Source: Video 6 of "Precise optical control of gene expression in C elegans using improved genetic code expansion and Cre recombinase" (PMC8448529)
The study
The authors build a light-activated Cre recombinase for C. elegans, switch it on with a 365 nm laser in chosen single neurons so that only those neurons express a light-gated channel, and test what the two posterior touch receptor neurons, PLML (left) and PLMR (right), each contribute to behaviour.

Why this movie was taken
It is one of a set comparing worms with the red-light-activated channel Chrimson (fused to mKate2) in both PLM neurons, in neither, in PLML only, or in PLMR only. These worms have it only in PLMR and were grown with all-trans-retinal, the cofactor used with the channel. Several worms move freely on an agar plate with a thin bacterial lawn, inside a copper ring (inner diameter 17 mm). A WormLab tracking system films in greyscale; no fluorescence is shown. The whole plate is lit with 617 nm light. The pulse length, power and timing in this clip are not stated, and no clock or scale bar is printed.

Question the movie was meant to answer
Does the worms' movement change when the 617 nm light is delivered, and if so, how?

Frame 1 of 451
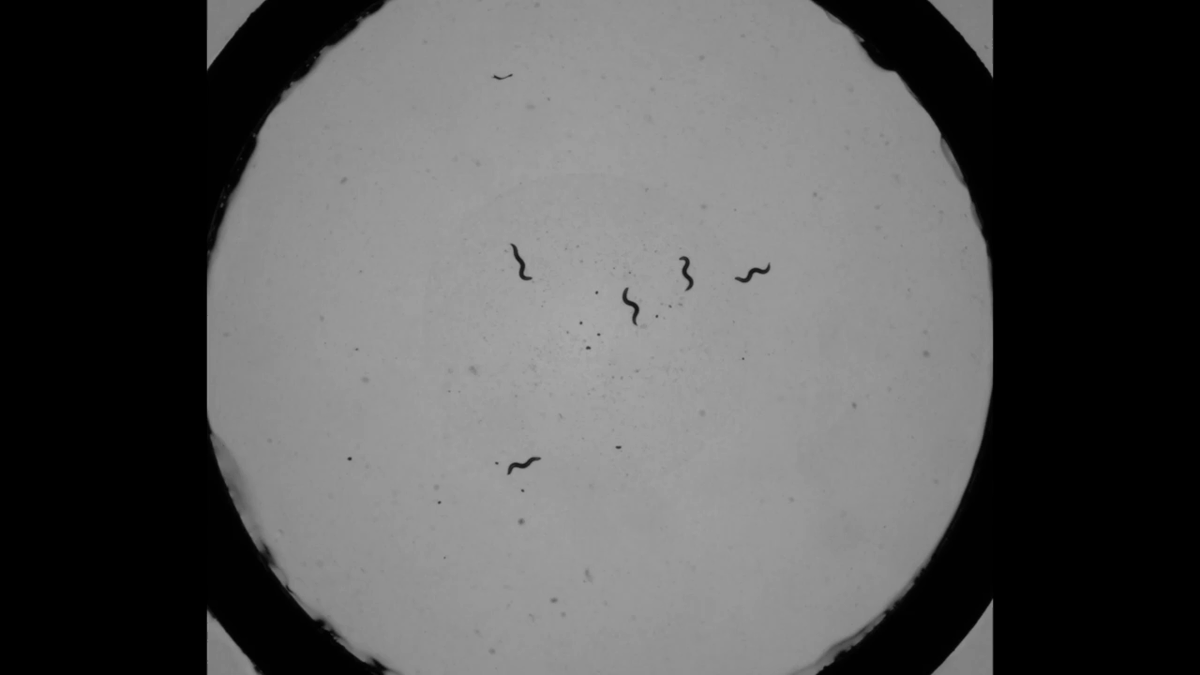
The worms are about to have a single touch neuron tested within an intact locomotor circuit. In *C. elegans*, a crawling wave arises when motor neurons contract dorsal and ventral body-wall muscle in alternation, and command interneurons bias it forward (AVB, PVC) or backward (AVA, AVD, AVE). From other work, touch near the tail excites PLML and PLMR, which engage PVC and inhibit the backward circuit, so the worm speeds forward. Here only PLMR carries Chrimson. With retinal bound, 617 nm light should open this cation channel and depolarise PLMR without any touch, asking whether one PLM is enough to change movement.

At this moment, five worms of about 1 mm by the ring's scale, so probably adults, hold S-shaped postures with alternating bends, the shape of an undulating body rather than a limp or tightly coiled one. Their muscle patterning therefore looks intact. Most lie on or near the faint central lawn, where food usually slows crawling and leaves room for acceleration. A smaller, thinner object far from them may be a larva or debris. A single frame cannot show speed, direction or whether the light is on, so I treat this as a provisional starting state.

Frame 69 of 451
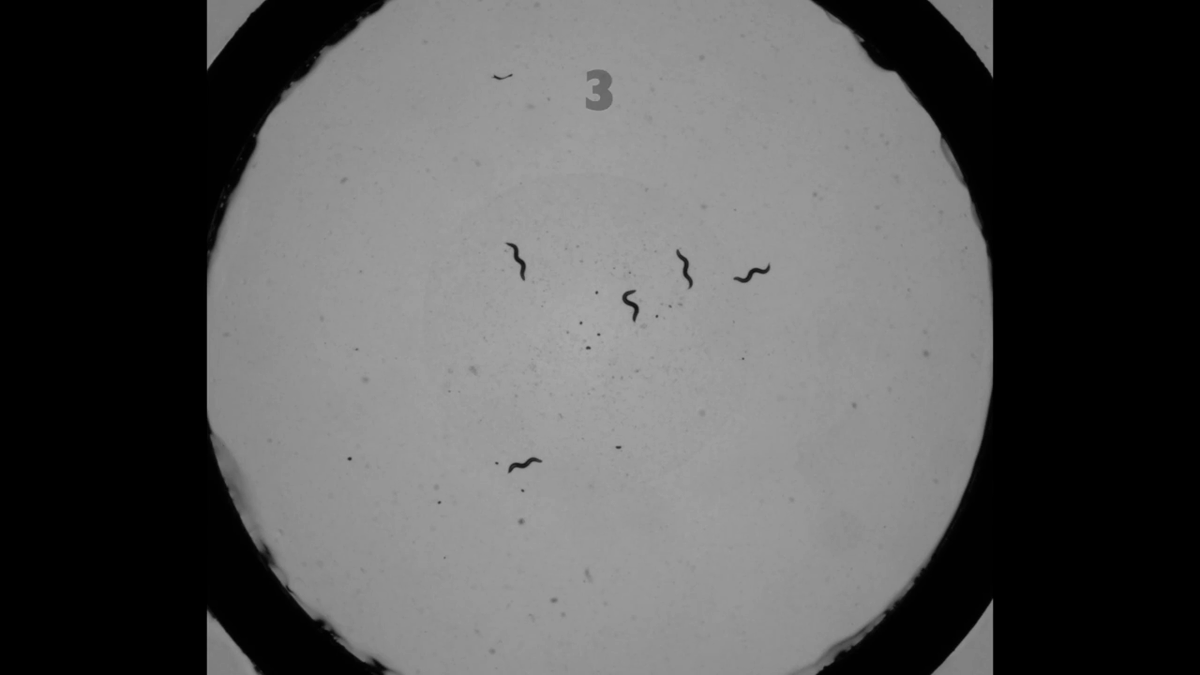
The worms are in a slow baseline state. On or near the food they barely crawl and mostly re-pose their heads, so the forward circuit seems only weakly driven. The probable head is the blunter, paler end of each animal; in other work the gut makes the rest of the body darker than the pharynx region. By that sign the central worm curls its head into a hook, its right-hand neighbour unfolds a hooked head while creeping forward about a tenth of a body length, and the outermost worm swings its head tip with its body almost fixed. The left worm does something different. Late in the interval its whole body slides tail-first by about a tenth of a body length, a small spontaneous reversal that carries its thinner tail end around a bend. The fifth adult scarcely shifts.

Net displacement is at most about a tenth of a body length. This resembles dwelling on food, which in other studies involves serotonin and dopamine signalling, although slow crawling alone cannot establish that here.

The "3" that has appeared is probably a countdown to illumination, which would make this the pre-stimulus reference, with PLMR's Chrimson presumably still closed. The thin distant object has not moved, making debris or a motionless larva more likely.

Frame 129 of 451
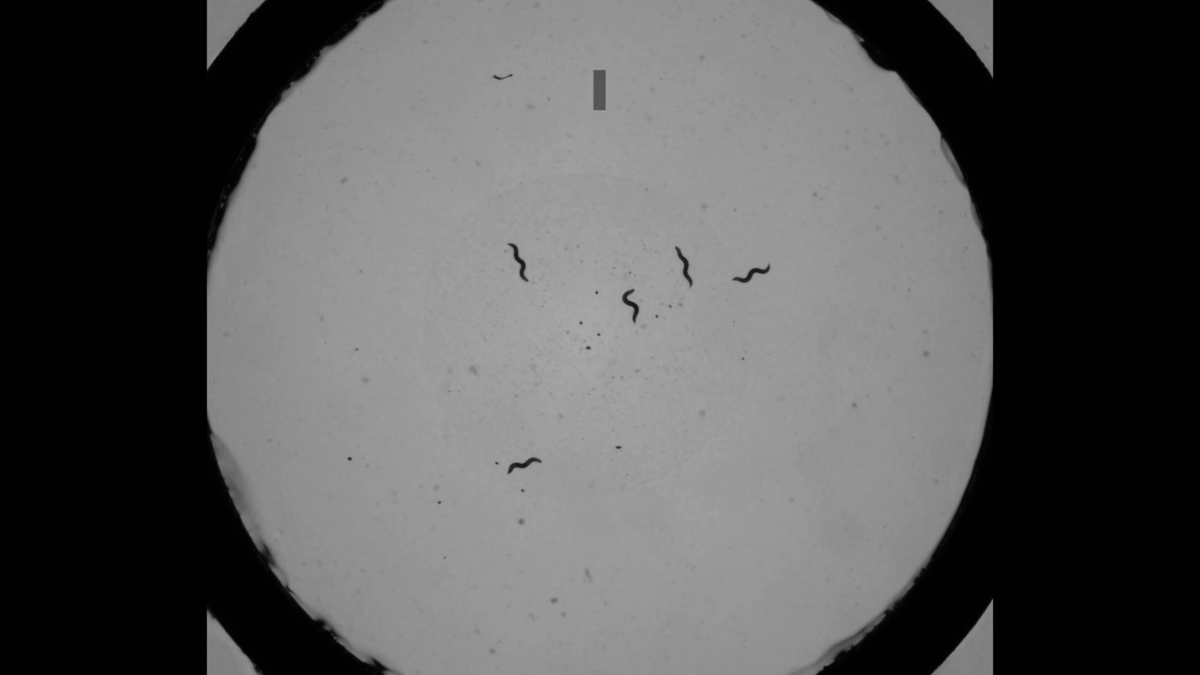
The worms stay in their slow baseline, and their forward circuit appears only weakly engaged. After a pause, the left lawn worm begins to creep back headfirst along the track it had reversed over, and the central worm's right-hand neighbour keeps creeping headfirst, each by less than a tenth of a body length over the interval. The central worm largely keeps its head hook, and the other two adults scarcely advance. Holding these bends means body-wall muscle tone is being maintained without a strong travelling wave. Going by their blunter, paler ends, both creeping animals are moving forward, so occasional slow forward crawling is part of the baseline and any response must exceed it.

The numbers run 3, 2, 1, which strengthens the countdown reading and suggests the 617 nm pulse is imminent. The quiet also suggests that the tracking light is not strongly driving PLMR through Chrimson, although an adapted response could look the same. A sudden acceleration in several worms at once should therefore stand out against this background.

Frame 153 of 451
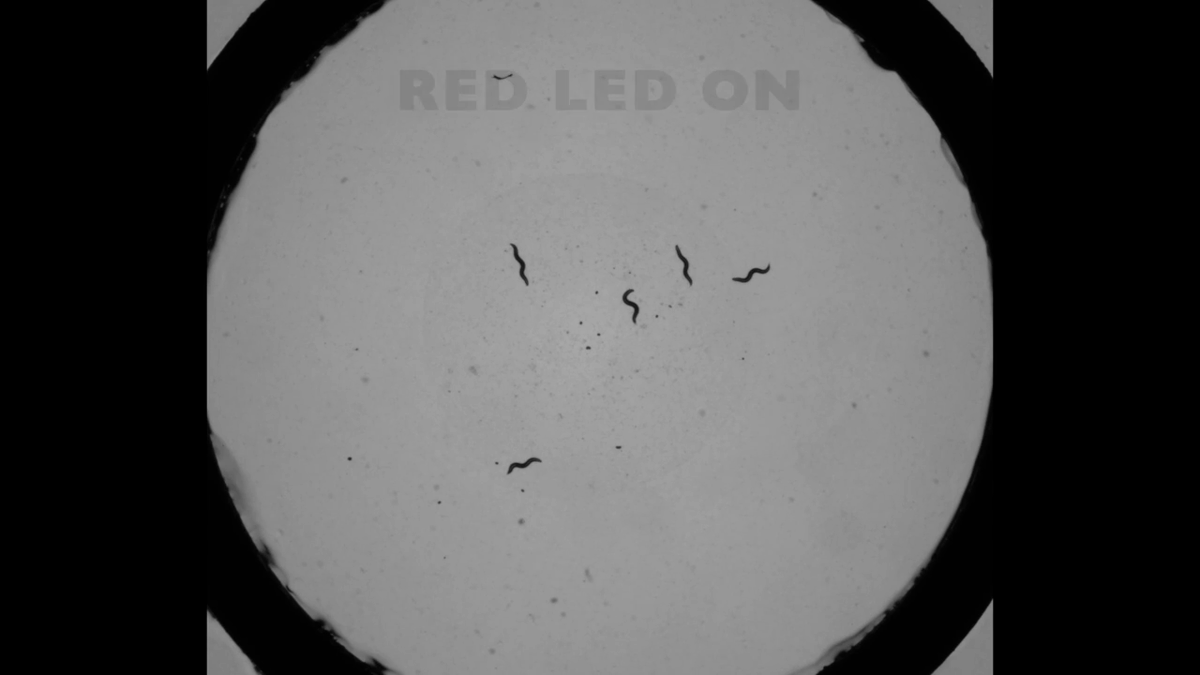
The worms are still in their slow on-food state as the stimulus begins. The "RED LED ON" caption is only just appearing, which confirms that the numbers were a countdown, but the plate does not visibly brighten, so the exact onset of the light cannot be read from the image. None of the five adults has shown a coordinated change. The left lawn worm flattens its bends and lengthens slightly along its axis, the central worm's right-hand neighbour creeps a little in the opposite direction, and the central worm keeps its hook. These small adjustments began before the caption, so they are ongoing baseline movement, not a PLMR response.

In other work, Chrimson opens within milliseconds of illumination, so any visible delay would lie mostly downstream, as PLMR recruits the forward circuit and muscles build a travelling wave. Stillness here therefore probably means that the light has barely started, and says nothing yet about whether PLMR alone is sufficient.

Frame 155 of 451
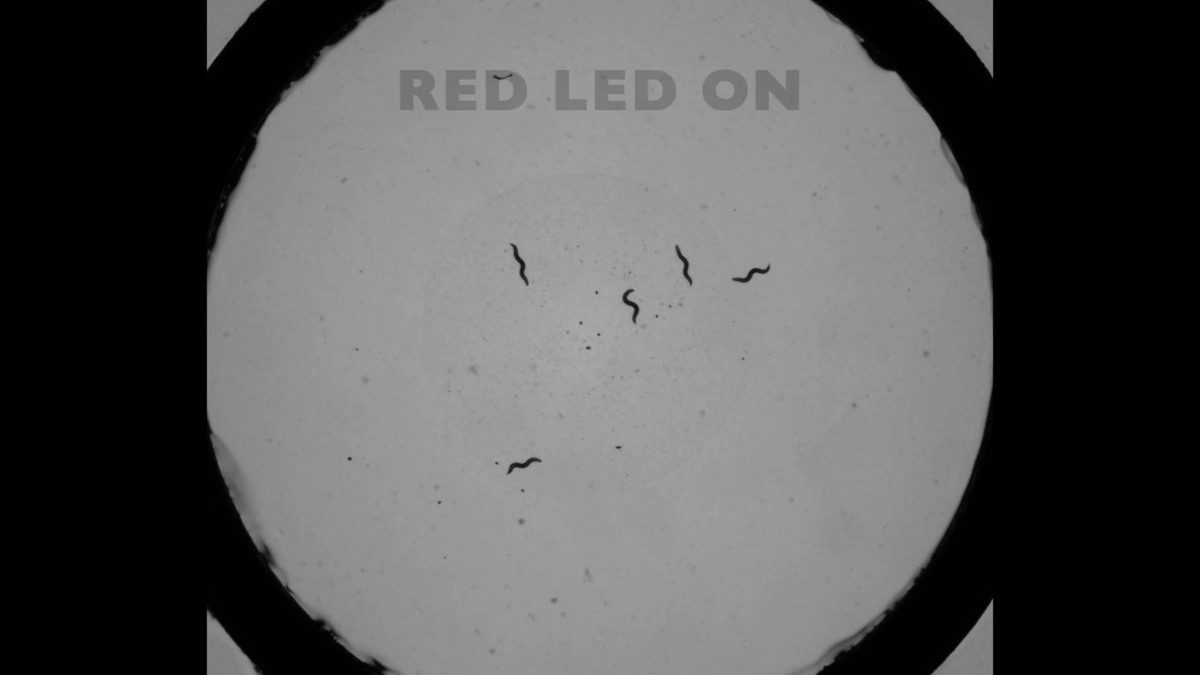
The worms cannot yet be judged for a response, because this frame repeats the same camera image of all five adults as the one before. The unchanged postures, including the central worm's hooked head, therefore do not show that the forward circuit is silent. Only the "RED LED ON" caption has darkened as it fades in, and it does not mark the precise start of the light.

Even if Chrimson is already passing current, PLMR does not drive muscle directly. Its signal would have to pass through interneurons such as PVC, then motor neurons, before body-wall muscle could reshape the body against the agar. In other studies, worms begin to move within a fraction of a second of tail touch. The earlier titles came about 30 frames apart, so if they count seconds, these two frames span less than a tenth of a second.

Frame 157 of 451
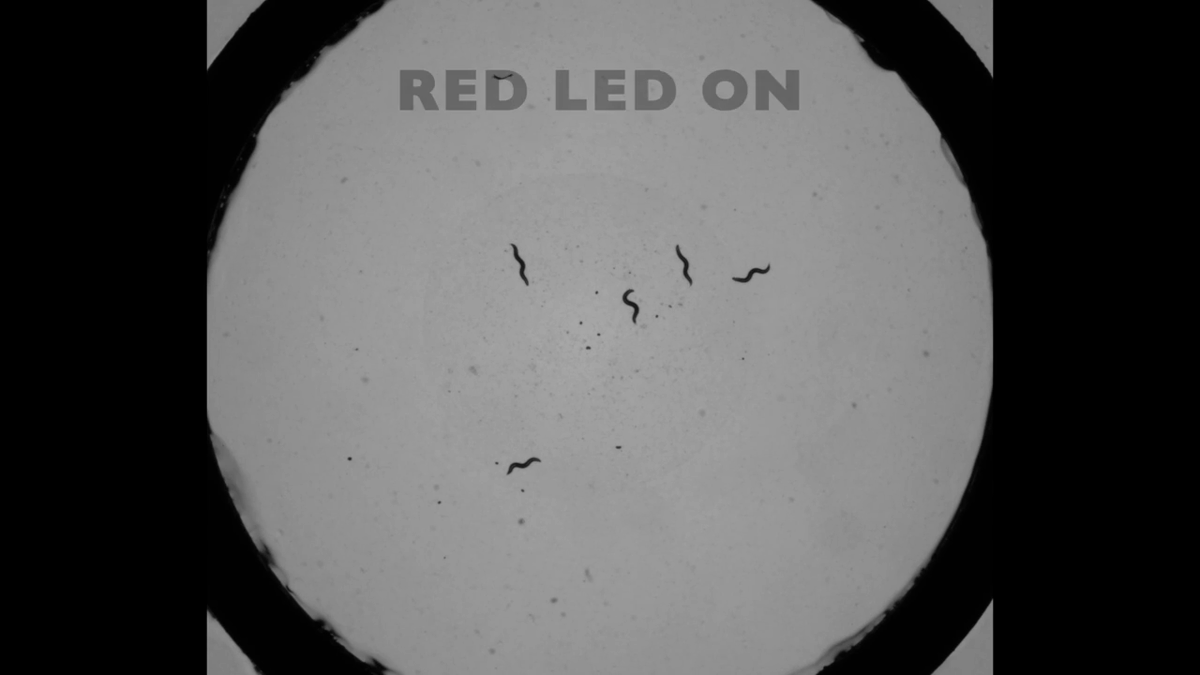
The worms still show no shared motor response. This is the first new view of them since the caption began, and the left worm and the central worm's right-hand neighbour merely continue their slow forward creep by about half a hundredth of a body length. The central and outermost worms hold their bends. The fifth slips very slightly along its own axis toward its thinner, probably tail, end, a step no larger than some of its baseline re-posing.

Body-wall muscle is therefore still largely holding the on-food posture. Either PLMR's Chrimson has not yet been lit, or its depolarisation has not yet passed through the interneurons and motor neurons to produce visible bending. Posture alone cannot separate these two possibilities, and one new view is too little to suggest that PLMR alone is insufficient. The useful sign would be several worms, now bent differently and facing different ways, starting to move at nearly the same time.

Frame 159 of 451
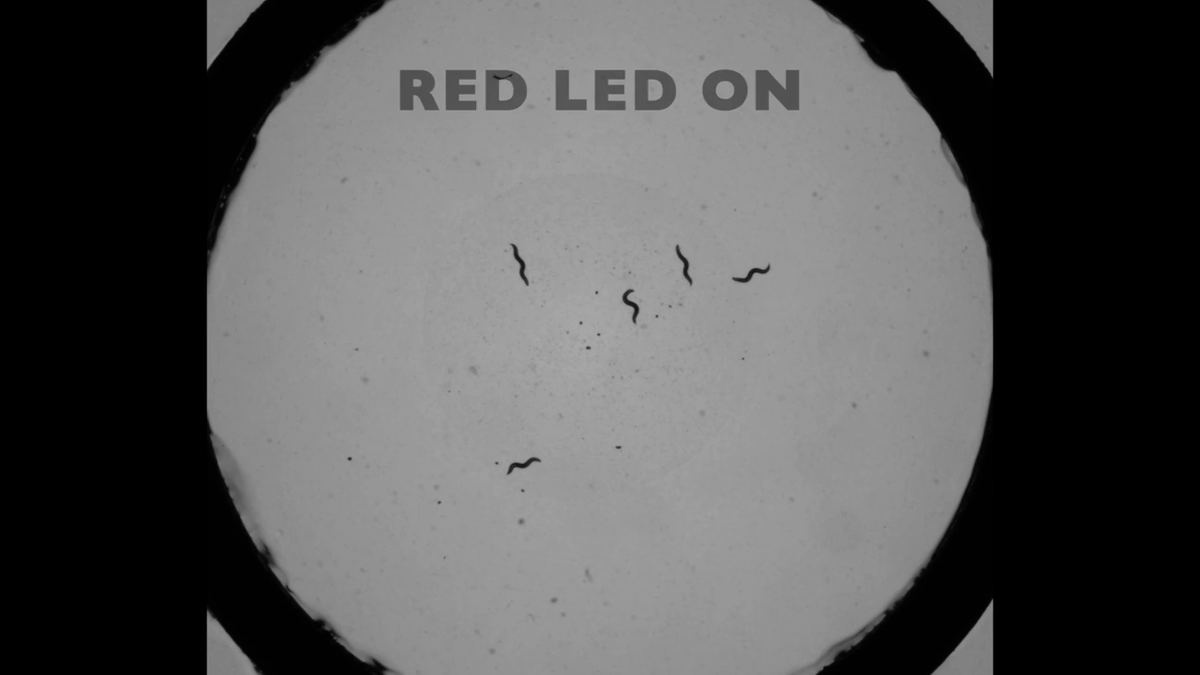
The worms give no new evidence here, because this frame repeats the previous camera image of all five adults. Their identical bends, including the central worm's hooked head, show only that the view has not refreshed, so neither stillness nor slow creep can be read from them.

Whatever PLMR's membrane potential may be, any change in muscle since the last view is hidden. In other work, PLM neurons form gap junctions with PVC (PMC4807823), which should pass depolarisation quickly. If the light is already on, the remaining delay is probably in recruiting motor neurons and building enough muscle force to shift the body against the agar. The interval neither supports nor weakens the idea that PLMR alone is sufficient.

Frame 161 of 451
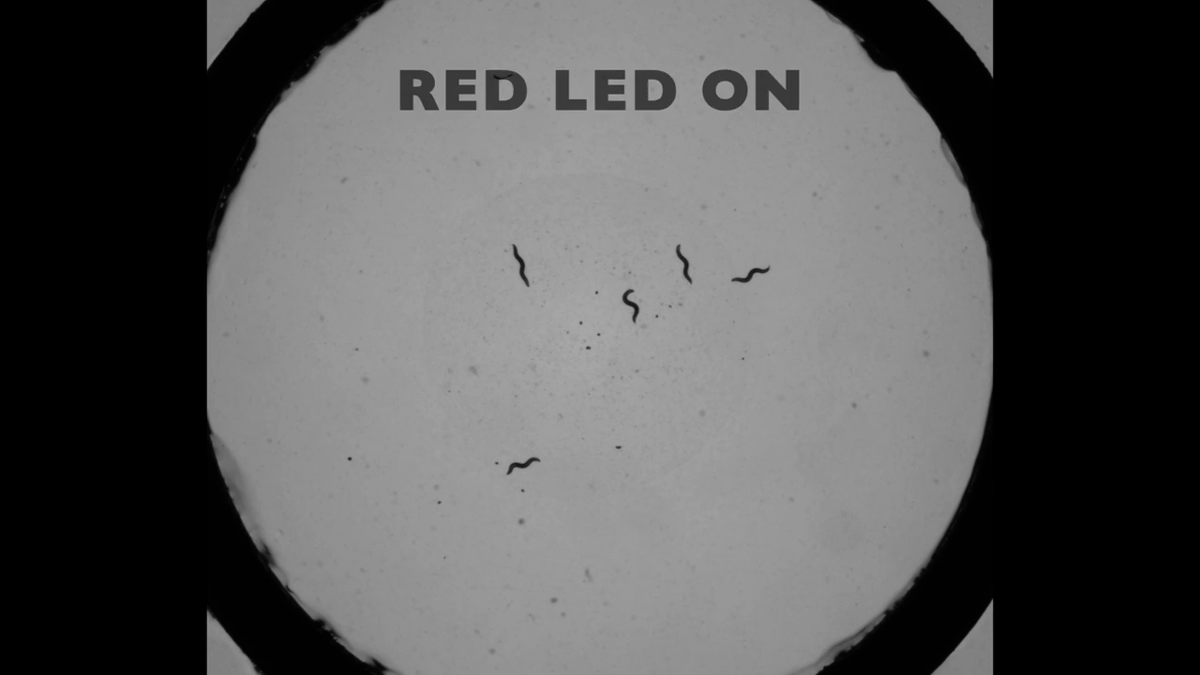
Forward crawling is starting in several worms at once, the first sign that exciting PLMR may be enough to engage the forward circuit. In a single refresh of the view, the left lawn worm and the outermost worm each slide headfirst by about three to four hundredths of a body length, and the central worm's right-hand neighbour by about two. In the left worm the trailing tail tip loses its slight hook as it is drawn into line. The central worm edges forward by about a hundredth but keeps its hooked head. The fifth slips a hundredth toward its probable tail. Plate specks stay put.

The left and outermost worms and the neighbour each move farther in this step than in any baseline step, and they face different ways, so a plate shift cannot explain it. Near-simultaneous onset fits PLMR's depolarisation reaching PVC and the forward motor neurons. Movement appears about six to ten frames after the caption began to fade in, roughly a third of a second or less if the countdown ran in seconds, but the true light onset is unknown. A general response to light would look the same here.

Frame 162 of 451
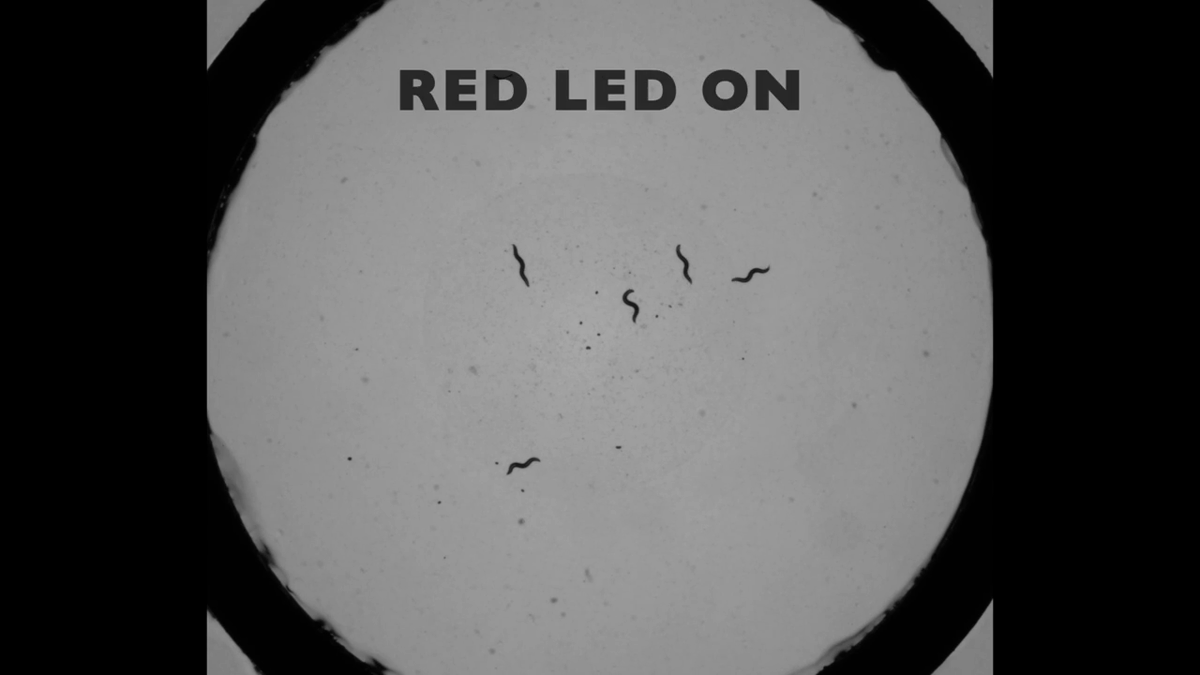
The worms cannot be seen to continue or stop, because this frame repeats the camera image of the previous one. The left lawn worm's straightened tail tip, the central worm's hooked head and the other adults' bends are the same picture, so this apparent pause is not behavioural.

The headfirst step shared by three worms therefore stands as it was, neither strengthened nor weakened as the start of a PLMR-driven response. If PLMR has recruited PVC and the forward motor neurons, the next new view should show the same animals farther along their own axes, with bends moving toward their tails. Whether PLMR alone is sufficient remains open until then.

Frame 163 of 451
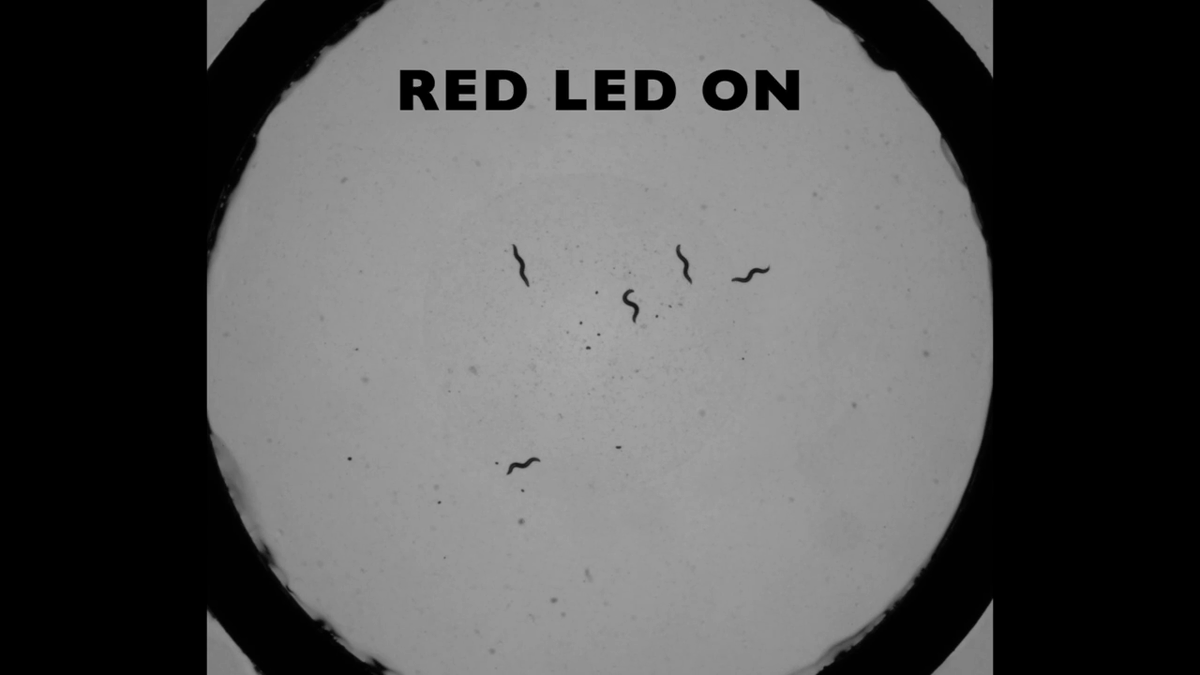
The worms remain in the same repeated view, so nothing new can be said about their muscles or forward circuit. All five adults, including the central worm with its hooked head, appear unchanged only because the camera image has not refreshed since the shared headfirst step.

This gap cannot tell whether PLMR's signal is now building a travelling wave through PVC and the forward motor neurons or has already faded. The caption is now fully opaque, but that is editing and does not report light intensity or Chrimson current. It also covers the thin, distant object that showed through the lettering one frame ago, so if that object is a larva, its behaviour cannot be followed for now. The five adults remain the only usable readout of whether PLMR alone is sufficient.

